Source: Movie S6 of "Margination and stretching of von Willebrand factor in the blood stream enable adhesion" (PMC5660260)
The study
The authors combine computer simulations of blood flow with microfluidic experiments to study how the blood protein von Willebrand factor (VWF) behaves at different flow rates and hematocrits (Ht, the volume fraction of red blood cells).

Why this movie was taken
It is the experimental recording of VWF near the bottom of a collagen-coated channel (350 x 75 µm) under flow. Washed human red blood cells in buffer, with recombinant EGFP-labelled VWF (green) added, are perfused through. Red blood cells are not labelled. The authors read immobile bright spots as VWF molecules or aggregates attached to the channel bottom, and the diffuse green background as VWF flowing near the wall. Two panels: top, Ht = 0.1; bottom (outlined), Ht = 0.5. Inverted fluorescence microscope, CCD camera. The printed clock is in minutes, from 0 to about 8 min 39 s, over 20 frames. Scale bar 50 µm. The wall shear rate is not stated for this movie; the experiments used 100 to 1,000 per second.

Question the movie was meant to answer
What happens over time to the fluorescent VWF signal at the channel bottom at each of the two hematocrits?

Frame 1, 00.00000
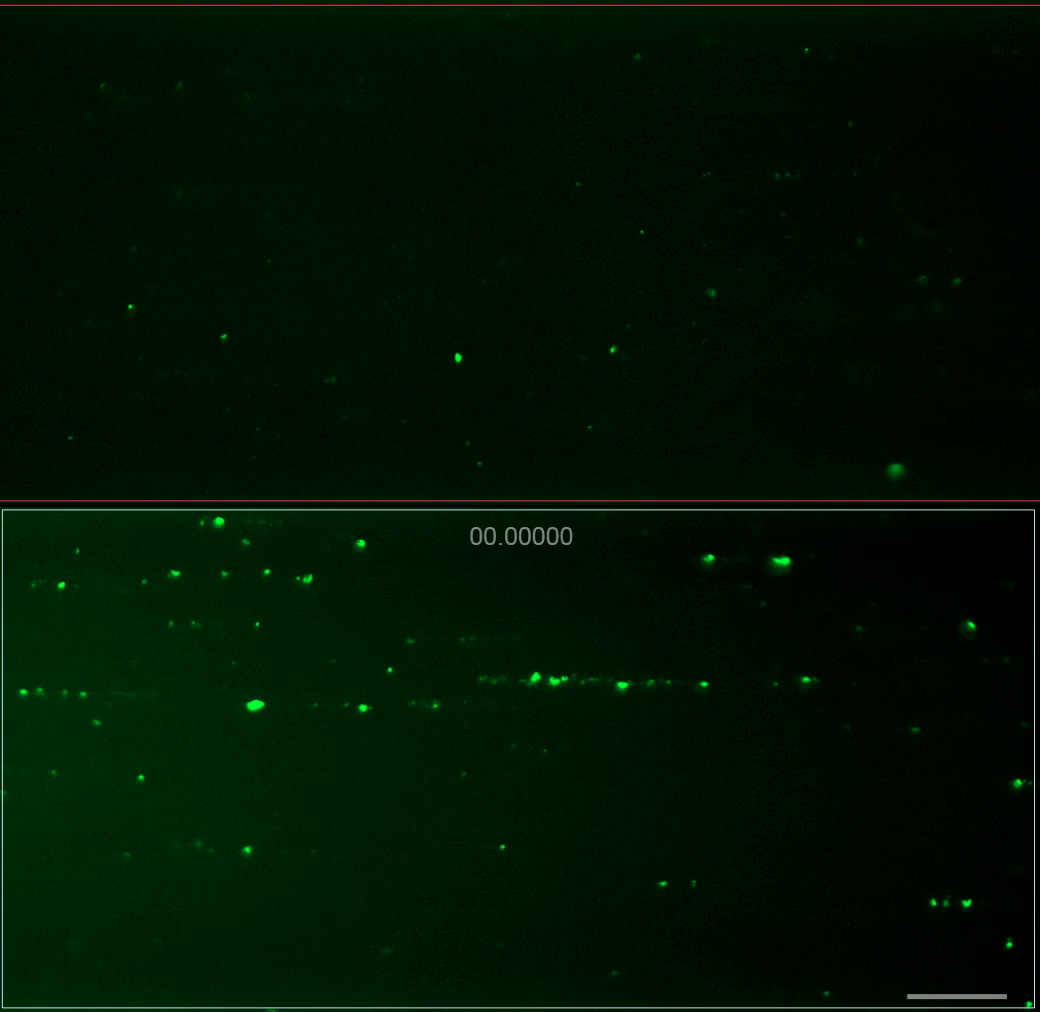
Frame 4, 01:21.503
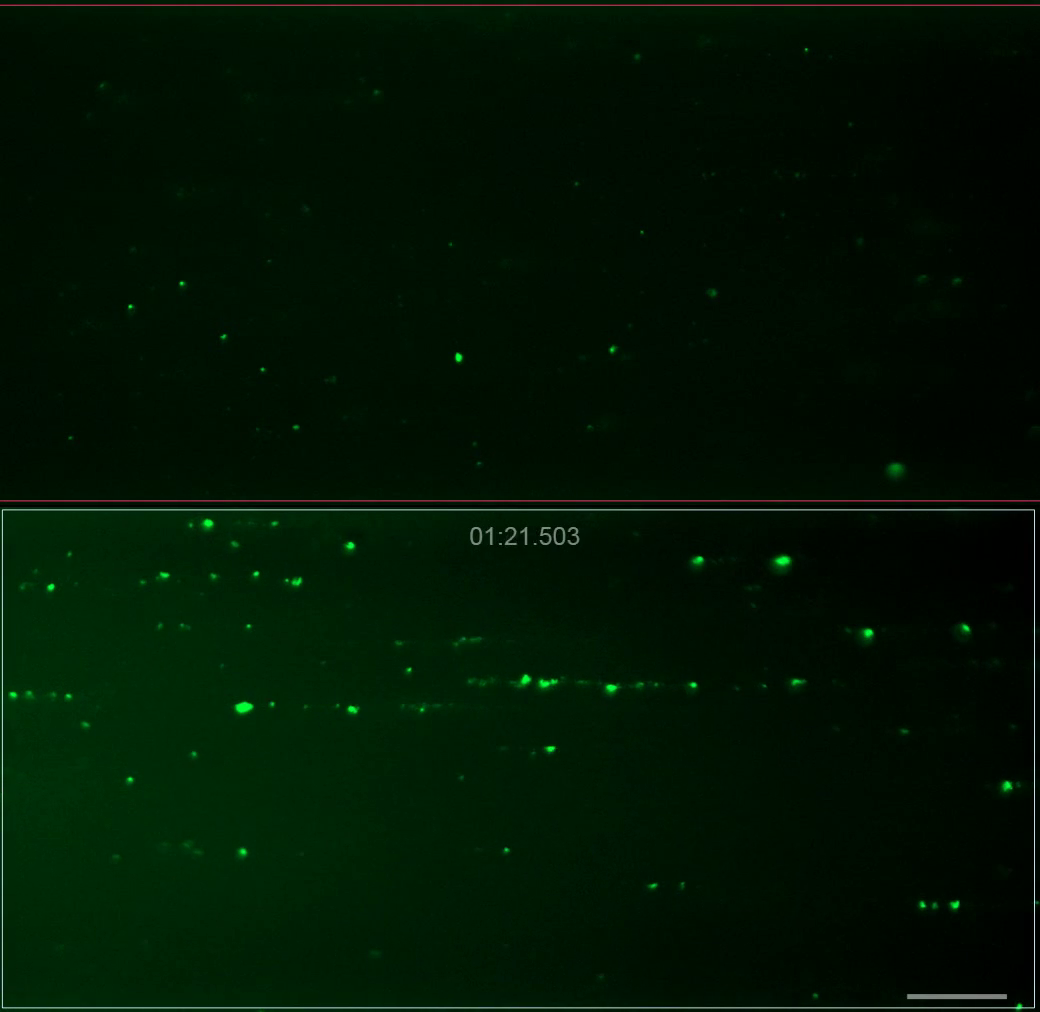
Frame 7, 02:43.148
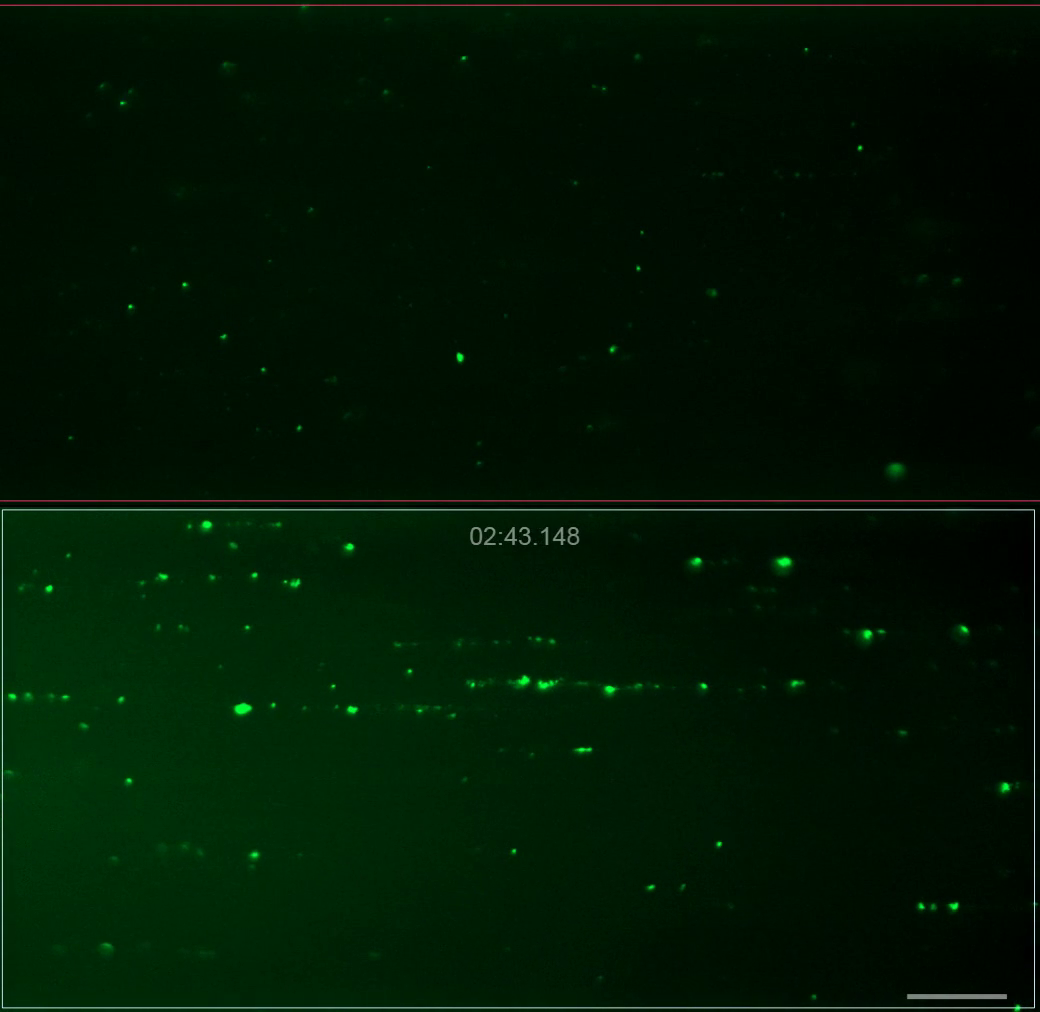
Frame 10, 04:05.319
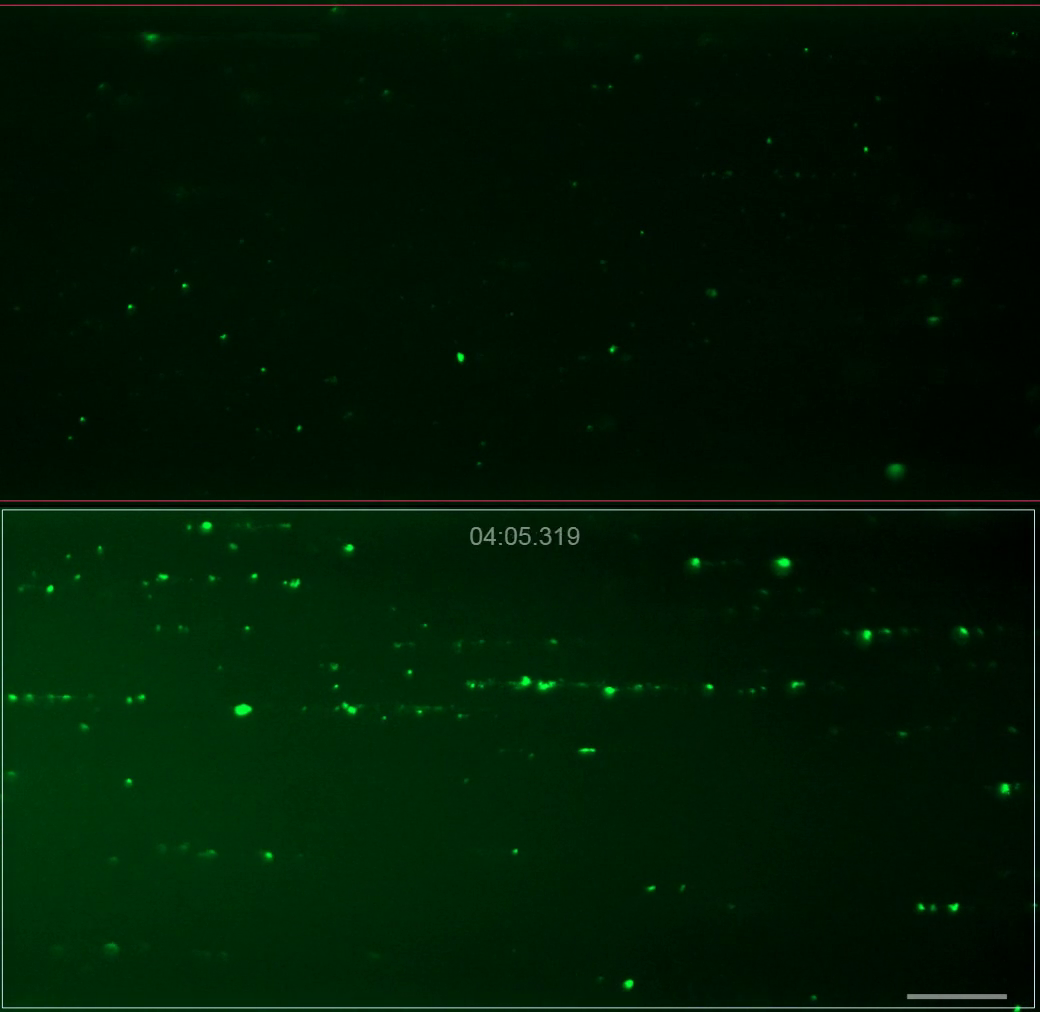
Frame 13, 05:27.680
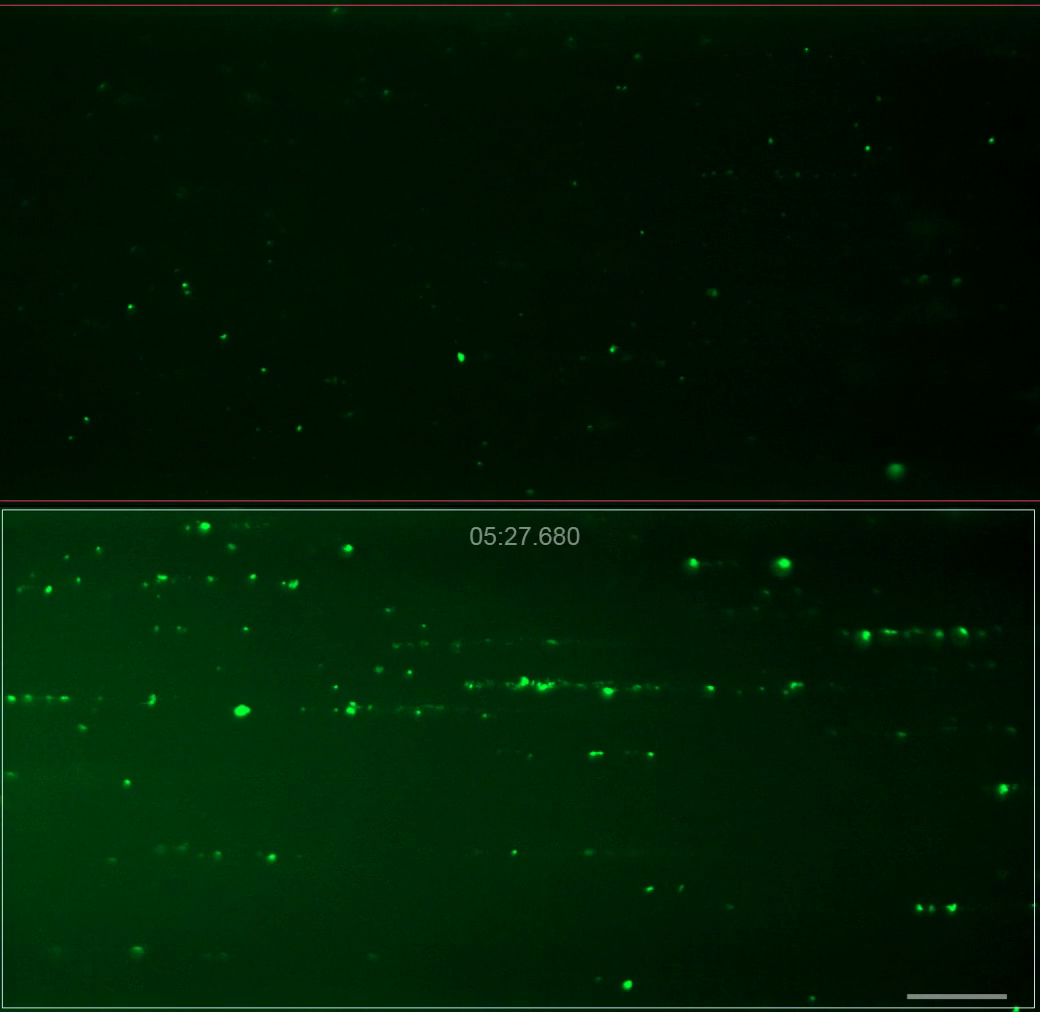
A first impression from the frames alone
Diffuse near-wall VWF signal climbs for more than eight minutes only at high hematocrit, too slowly for margination alone. Seen: the diffuse signal at Ht 0.5 about doubles at mid-field and spreads into the formerly dark downstream end, while at Ht 0.1 it stays nearly flat. Established: at 100 to 1,000 per second, fluid crosses this field quickly, so cell-driven redistribution within the field should not need minutes. Inference: a slower process is layered on top, such as an unresolved bound VWF film, changing VWF or red cell supply (for example cells settling in the syringe or tubing), a changing cell-free layer, or drifting focus or stray light. Reading all of the rise as flowing VWF may overstate margination.

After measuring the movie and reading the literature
Background VWF glow doubles slowly at high hematocrit
In one recording with many red blood cells, the smooth green glow of a clotting protein at the channel floor kept rising for almost nine minutes, while in one recording with few cells it stayed nearly flat, and the movie cannot tell whether the cause is supply, stuck protein, optics or protein moving to the wall.

No test of cause can be run on this movie: it has one channel per hematocrit, no wash-out, no depth profile and no wall reference in the Ht 0.5 panel. What follows is a firm observation and weak attributions.

The smooth glow in the Ht 0.5 panel does keep rising. Away from spots it goes from 21.2 to 44.0 grey levels in 8.6 min, against 12.9 to 14.1 at Ht 0.1. All 160 of 160 background tiles gain more than 10 levels at Ht 0.5 and none of 160 at Ht 0.1. The Ht 0.5 curve bends gently (tau about 18 min); the small Ht 0.1 rise levels off with tau below 3 min.

The impression of signal spreading into the dark downstream end is wrong. Every column gains 20-23 levels although they start between 36 and 4, with no ordered delay along the stream. A nearly uniform layer is added, and because the display is clipped to black, 'doubling' is a display statement.

Lamp, exposure and display gain are excluded as causes: stuck spots keep their integrated brightness and the clock and scale bar hardly change. Some defocus occurs early; the glow rises long afterwards. Stray light or changing optical depth remains possible.

Fluid should cross the field in well under a second (my estimate), so margination within the field should not need minutes. The rise has the same cross-stream shape as the glow already present (r 0.96), which favours more of the same light. I lean to drifting supply or wash-in (about 35%). Against it, the Ht 0.1 channel levels off quickly, the along-stream gradient does not scale with the rise, and washed cells in buffer gave steady flow elsewhere (PMC9312500). A bound VWF film (about 30%) fits the growing adhesion, but spots are gained mainly in the upper half while the glow is symmetric. Optics gets 20%. Slowly changing margination gets 15%; in square channels beads gather toward corners at high hematocrit (PMC8539585), whereas this rise weakens toward the panel edges.

The paper measures the glow once, after five minutes, and plots it without time. Over time it plots only spots, background subtracted. Fig 7a appears to be this field at 500 per second. I found no report of the rise. In this recording the Ht 0.5/0.1 display ratio moves from 1.65 to 3.12, so a single-time margination value may depend on when it is read. Whether other channels behave the same is unknown.

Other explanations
1) Unresolved bound VWF film on collagen, about 30%. For: in the panel with strong adhesion; background and spot signal both rise (r 0.97, trivial for two monotonic curves); sample-locked mid-scale texture covariance grows 0.36 -> 0.61. Against: spot gains by band are -4.3, 75, 45, 26, 31.5, 3.9, 7.2, 5.7 (top to bottom; first band touches frame and clock) while the rise is symmetric; increments do not correlate (r -0.03); Ht 0.1 texture also grows (0.17 -> 0.21) and compression could contribute.
2) Optics: stray light, black-level drift, focus or changed optical depth, about 20%. For: the rise is mostly additive; a confocal study attributes a brighter channel to lower optical depth of treated blood (PMC7093031). Against: a pure offset has no cross-stream shape (16-18 at edges, 25 in the middle); pure gain contradicts constant spots; spot peaks change mainly in the first 3 frames. No wall is visible in the Ht 0.5 panel, so not closed; the Ht 0.1 upper-edge glow changed only 24 -> 26.
3) Near-wall flowing VWF still accumulating through margination or a changing cell-free layer, about 15%. For: sign and hematocrit dependence. Against: washed-cell experiments treat margination as complete 20 mm downstream and find particles focused toward the corners at higher Ht (PMC8539585), whereas here the rise is weaker toward the panel edges; but those are 2.9 um beads in a square channel and the panel may not reach the corners.
4) Light spilled from resolved spots: rejected, about 0.5 of 22.8 grey levels.

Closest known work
Nearest: PMC5660260 (source, opened). Same: higher diffuse signal at higher Ht, and spot adhesion over time. Left as new: the minutes-long time course of the diffuse signal, in one recording.
PMC8539585 (passages read): washed red cells with fluorescent particles, higher Ht changes near-wall focusing. Differs: no slow rise in passages read, beads.
PMC7093031 (passages read): platelet fluorescence at a wall in flowing blood, affected by optical depth. Differs: platelets, no minutes-long VWF rise in passages read.
PMC9312500 (passages read): delivered hematocrit rises over tens of minutes from a settling syringe (dextran blood, measured every 10 min), while PBS blood is steady. Differs: no VWF, no fluorescence.
Abstracts only: PMC9229591, PMC5620946, PMC3552855.

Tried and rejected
Gain, lamp or exposure change (spots constant); per-frame display scaling (clock 152-167, scale bar 135-141); a front spreading downstream (equal gain; no ordered delay); pure multiplicative rise with hidden black level (slope 1.09 cannot give the edge-to-centre difference); spot spill-over; focus drift as sole cause. Inconclusive: texture test for bound film. Not possible: wall reference at Ht 0.5, wash-out, depth, replicate.

